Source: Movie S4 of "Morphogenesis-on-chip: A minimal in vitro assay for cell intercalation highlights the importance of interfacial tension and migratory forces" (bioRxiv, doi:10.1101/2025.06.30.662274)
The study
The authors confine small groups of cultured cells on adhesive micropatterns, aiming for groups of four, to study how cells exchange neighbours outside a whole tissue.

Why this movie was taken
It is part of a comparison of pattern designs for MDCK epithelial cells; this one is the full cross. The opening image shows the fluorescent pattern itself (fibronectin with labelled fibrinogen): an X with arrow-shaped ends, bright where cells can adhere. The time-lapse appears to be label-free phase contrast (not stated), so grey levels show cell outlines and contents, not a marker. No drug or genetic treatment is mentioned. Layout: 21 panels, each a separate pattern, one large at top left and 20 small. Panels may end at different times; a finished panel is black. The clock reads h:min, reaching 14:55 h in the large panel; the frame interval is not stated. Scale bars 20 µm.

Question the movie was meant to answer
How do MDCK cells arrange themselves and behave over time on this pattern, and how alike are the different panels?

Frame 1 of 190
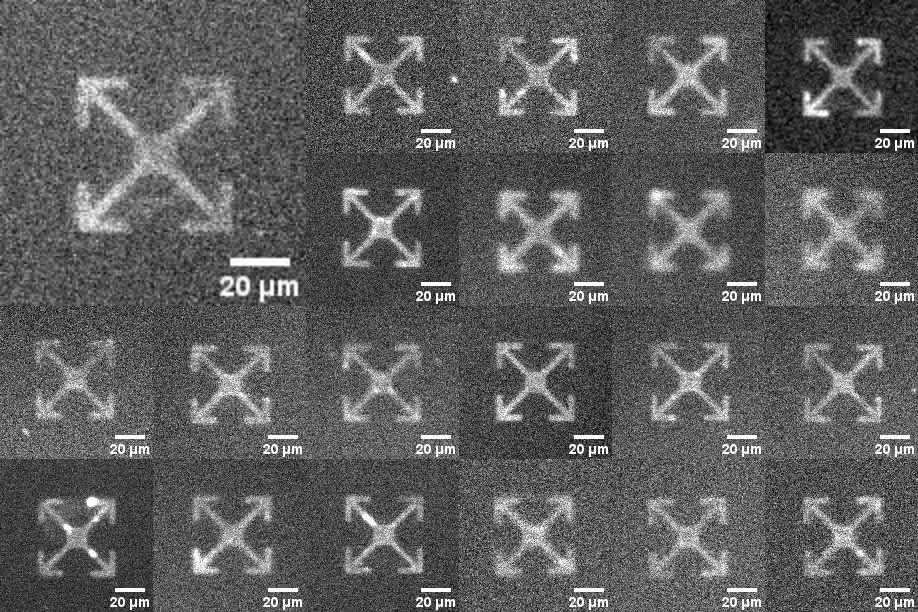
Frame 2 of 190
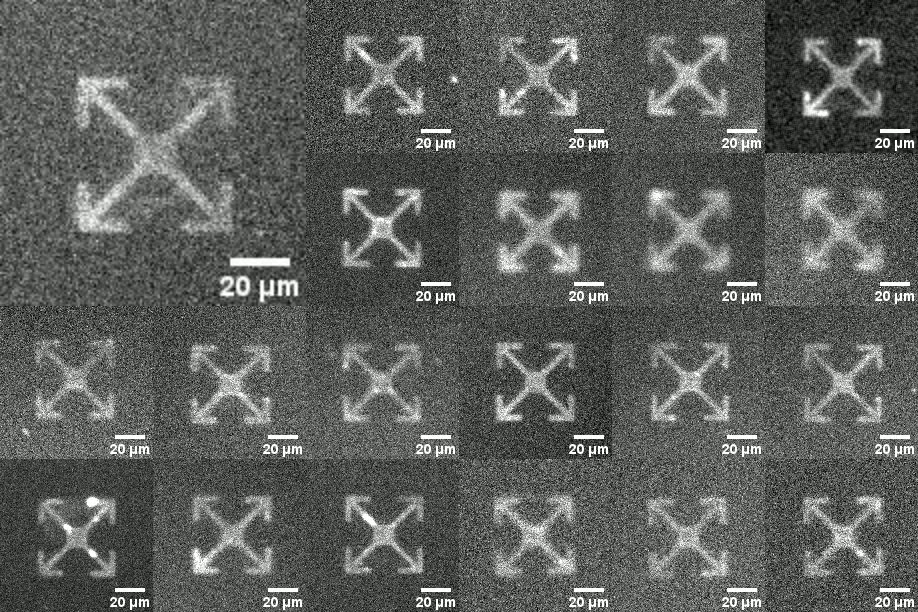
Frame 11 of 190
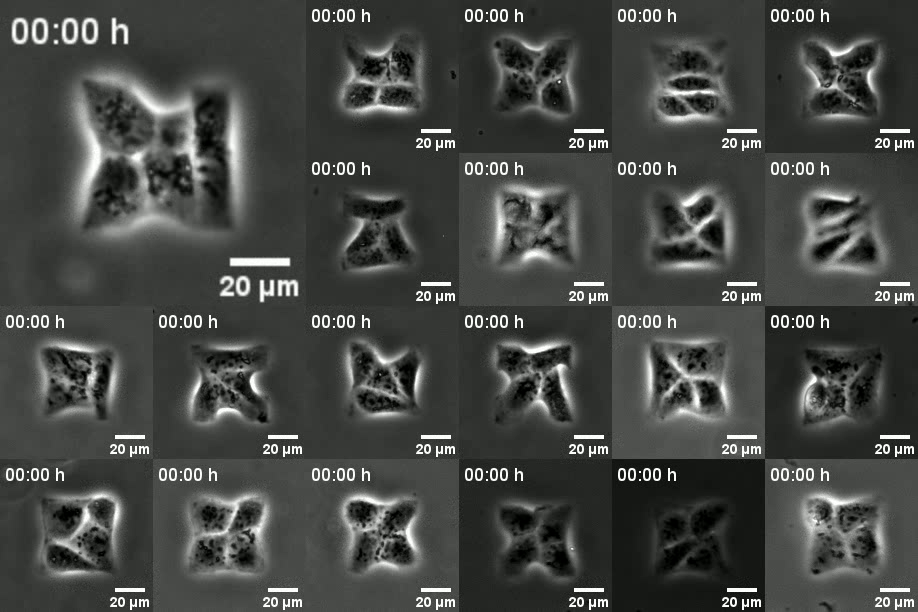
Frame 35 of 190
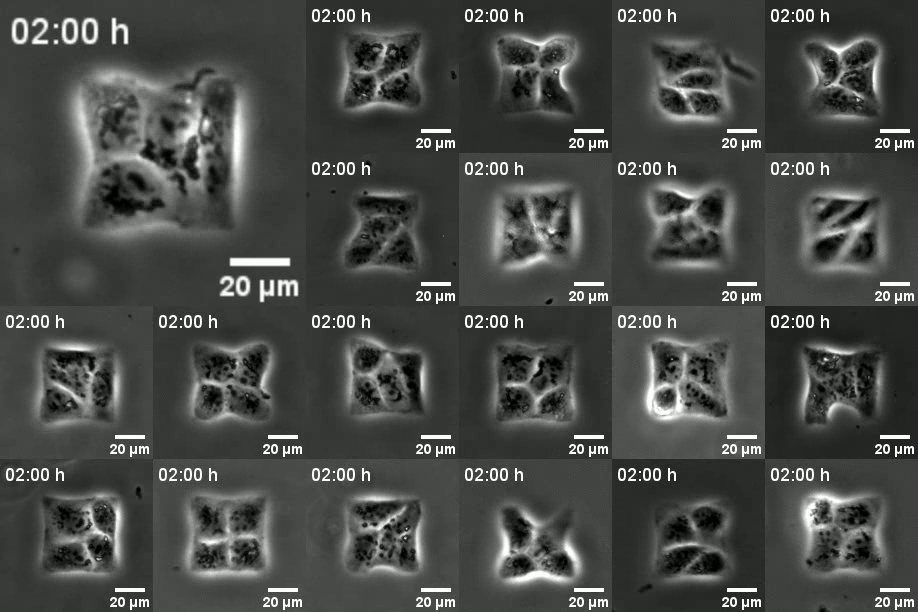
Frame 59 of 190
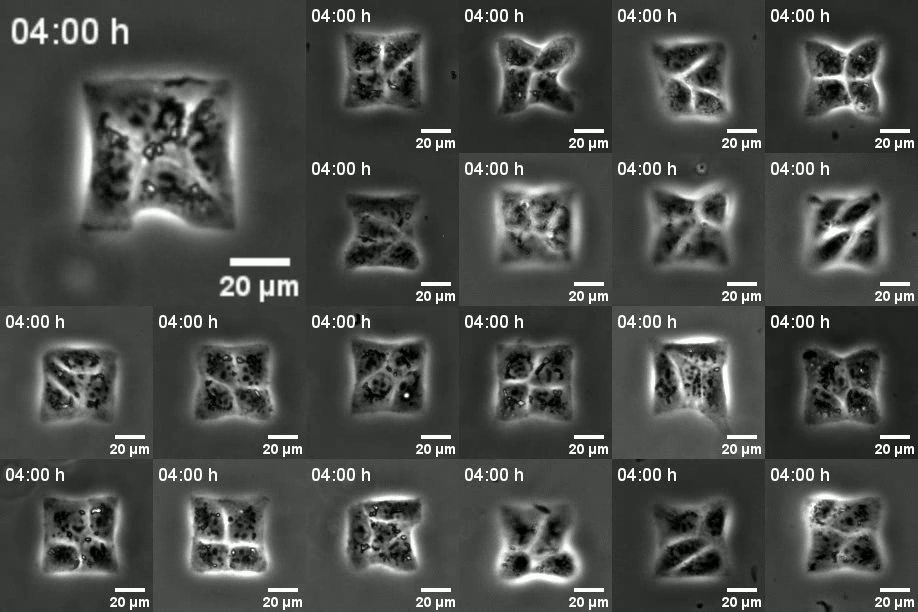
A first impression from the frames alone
Corners with bright ligand patches may be where cells lose grip or round up. Seen: the pattern image shows a bright patch at or near the upper-left corner of the third small second-row cross and near the upper-right arrowhead of the first bottom-row cross. In the second-row group the upper-left cell gives up that corner (about 04:40-06:00) and later rounds there (about 10:10-11:05). In the first bottom-row group the upper-right cell is compact and bulging from about 06:00 to 09:00. Inference: aggregated protein may be poorly bound or may present ligand badly, so a local defect could weaken grip. Two cases are few, and the first top-row group loses a corner with no obvious patch, so coincidence is possible. The notes treated the patterns as nearly identical.

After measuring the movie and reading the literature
Bright protein patches not shown to loosen cells
Two cell groups do let go of, or round up over, a bright spot of adhesive protein, but only 2 of 6 bright corners behaved this way, the same spots also held spread cells at other times, and no link shows outside the two groups that suggested it, although only a strong effect could have been detected.

What is missing comes first: the movie has no adhesion or force marker, the pattern label is fibrinogen in an 8-bit display, and only six corners are clearly bright. At that number a true event rate of 60% would be detected with power 0.77, but 30% with only 0.24. The result below is a weak null.

The sightings are real. In the third small row-2 group the upper-left cell recedes from 04:45, snaps free at about 05:10, and the corner is covered again by 06:15; the cell there rounds at about 10:05-10:55 and flattens by 11:20. In the first row-4 group the upper-right cell is round from about 06:00 until the panel ends. Each has a patch about 1.4 times its panel's median corner peak.

The weak-grip explanation is not supported. Both patches also bore a spread cell at other times. In shuffled strips of all 84 corners, rounding or loss was scored at 2 of 6 bright corners and 9 of 78 others (p=0.175), and at 0 of 4 against 8 of 72 once the two groups that suggested the idea are set aside. Arrowhead ligand at rounded corners was 1.08 against 0.99 (p=0.34), and automated rim and occupancy measures showed no correlation (p=0.46, 0.32).

Some results lean the other way. A shaft-including peak gave one-sided p=0.043 for rounding and 0.024 for any event, but not without the index groups; both clear losses had the highest such peak of their four corners; occupancy without the index groups stayed weakly negative (-0.18); and a lenient scoring adds one bright corner (3 of 6). None survives as independent evidence, and none is strong enough to dismiss a moderate effect. In Movie S1 squares there was no rim correlation, and brighter corners were if anything better covered (p=0.10).

The likeliest reading is spontaneous, reversible retraction. The first top-row group loses its corner in one five-minute step with only a weak local excess and regains it about 75 minutes later. One quadruplet in Movie S5 and Fig 1C rounds at a corner, actin-rich, then flattens undivided. Fig 3A-B shows corner retraction with traction maps; the other figures viewed plot junctions and tension. Non-mitotic rounding after partial adhesion loss is known (PMC10165398). That contraction causes the phase-contrast events is inference.

A decisive test would relate unsaturated fibronectin per arrowhead to detachment over several hundred corners, with paxillin or traction imaging.

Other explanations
Aggregate weakens grip, about 10%: for - the two index cases, the p_hi and loss results above; against - respreading over both patches (2 of 2), 4 of 6 bright corners uneventful, S1 occupancy in the opposite direction. More ligand raises traction and contraction, about 8%: for - small raw excess (1.08 vs 0.99); against - absent without index groups; no force data. Ligand difference marking another local defect (PEG damage, debris), about 5%: untested. Mitotic rounding, about 4%: against - r4c1 is round about 3 h and r2c3 about 1 h without division; for - none. Death or extrusion of the r4c1 cell, about 3%: its fate is not filmed. Imaging artefact: r2c3's pattern image is defocused and halos are optical, but the shape change persists over many consecutive frames.

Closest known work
Nearest opened: PMC10165398 (passages): partial loss of adhesion makes interphase cells round actively through actomyosin. Same: non-mitotic rounding linked to lost adhesion. Differs: forced detachment, no ligand patches, no MDCK quadruplets. PMC9399860 (passages): spreading of four other cell lines follows total available fibronectin rather than its arrangement. Not opened (search abstracts only): PMC10511242, epithelial doublets on H-patterns; PMC4696517, mitotic MDCK rounding. The source's Fig 3A-B is the closest for corner detachment. Left as new: nothing established; only an underpowered null for patch versus corner behaviour.

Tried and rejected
Tip-gradient threshold: rejected, thin or low-contrast corners read as lost (r4c5, r4c4). Blinding was incomplete: I had seen the index groups and could recognise them, and calls were mine alone, from about 15 frames per corner, so brief events can be missed. 'Bright' sets differ by measure: with shaft r1c4 LL, r2c3 UL, r3c4 LL, r4c1 UR, r4c2 LL, r4c3 UL; arrowhead only replaces r4c3 UL by the large panel's LL. Rim ranks of the arrowhead-only set look high (24, 58, 8, 11, 1, 19 corners above, of 84), but the mean within-panel rank is 1.83 vs 1.5 expected, p_hi=0.30, or 2.00, p_hi=0.18, after correcting for corner position; without index groups 1.50 and 1.75, p_hi=0.59 and 0.42. Several measures were tried and no correction for multiple tests was made. Registration: pattern shifts within about 3 px of the mean cross and outlines fit the phase images; pattern-to-phase stage offset unknown.

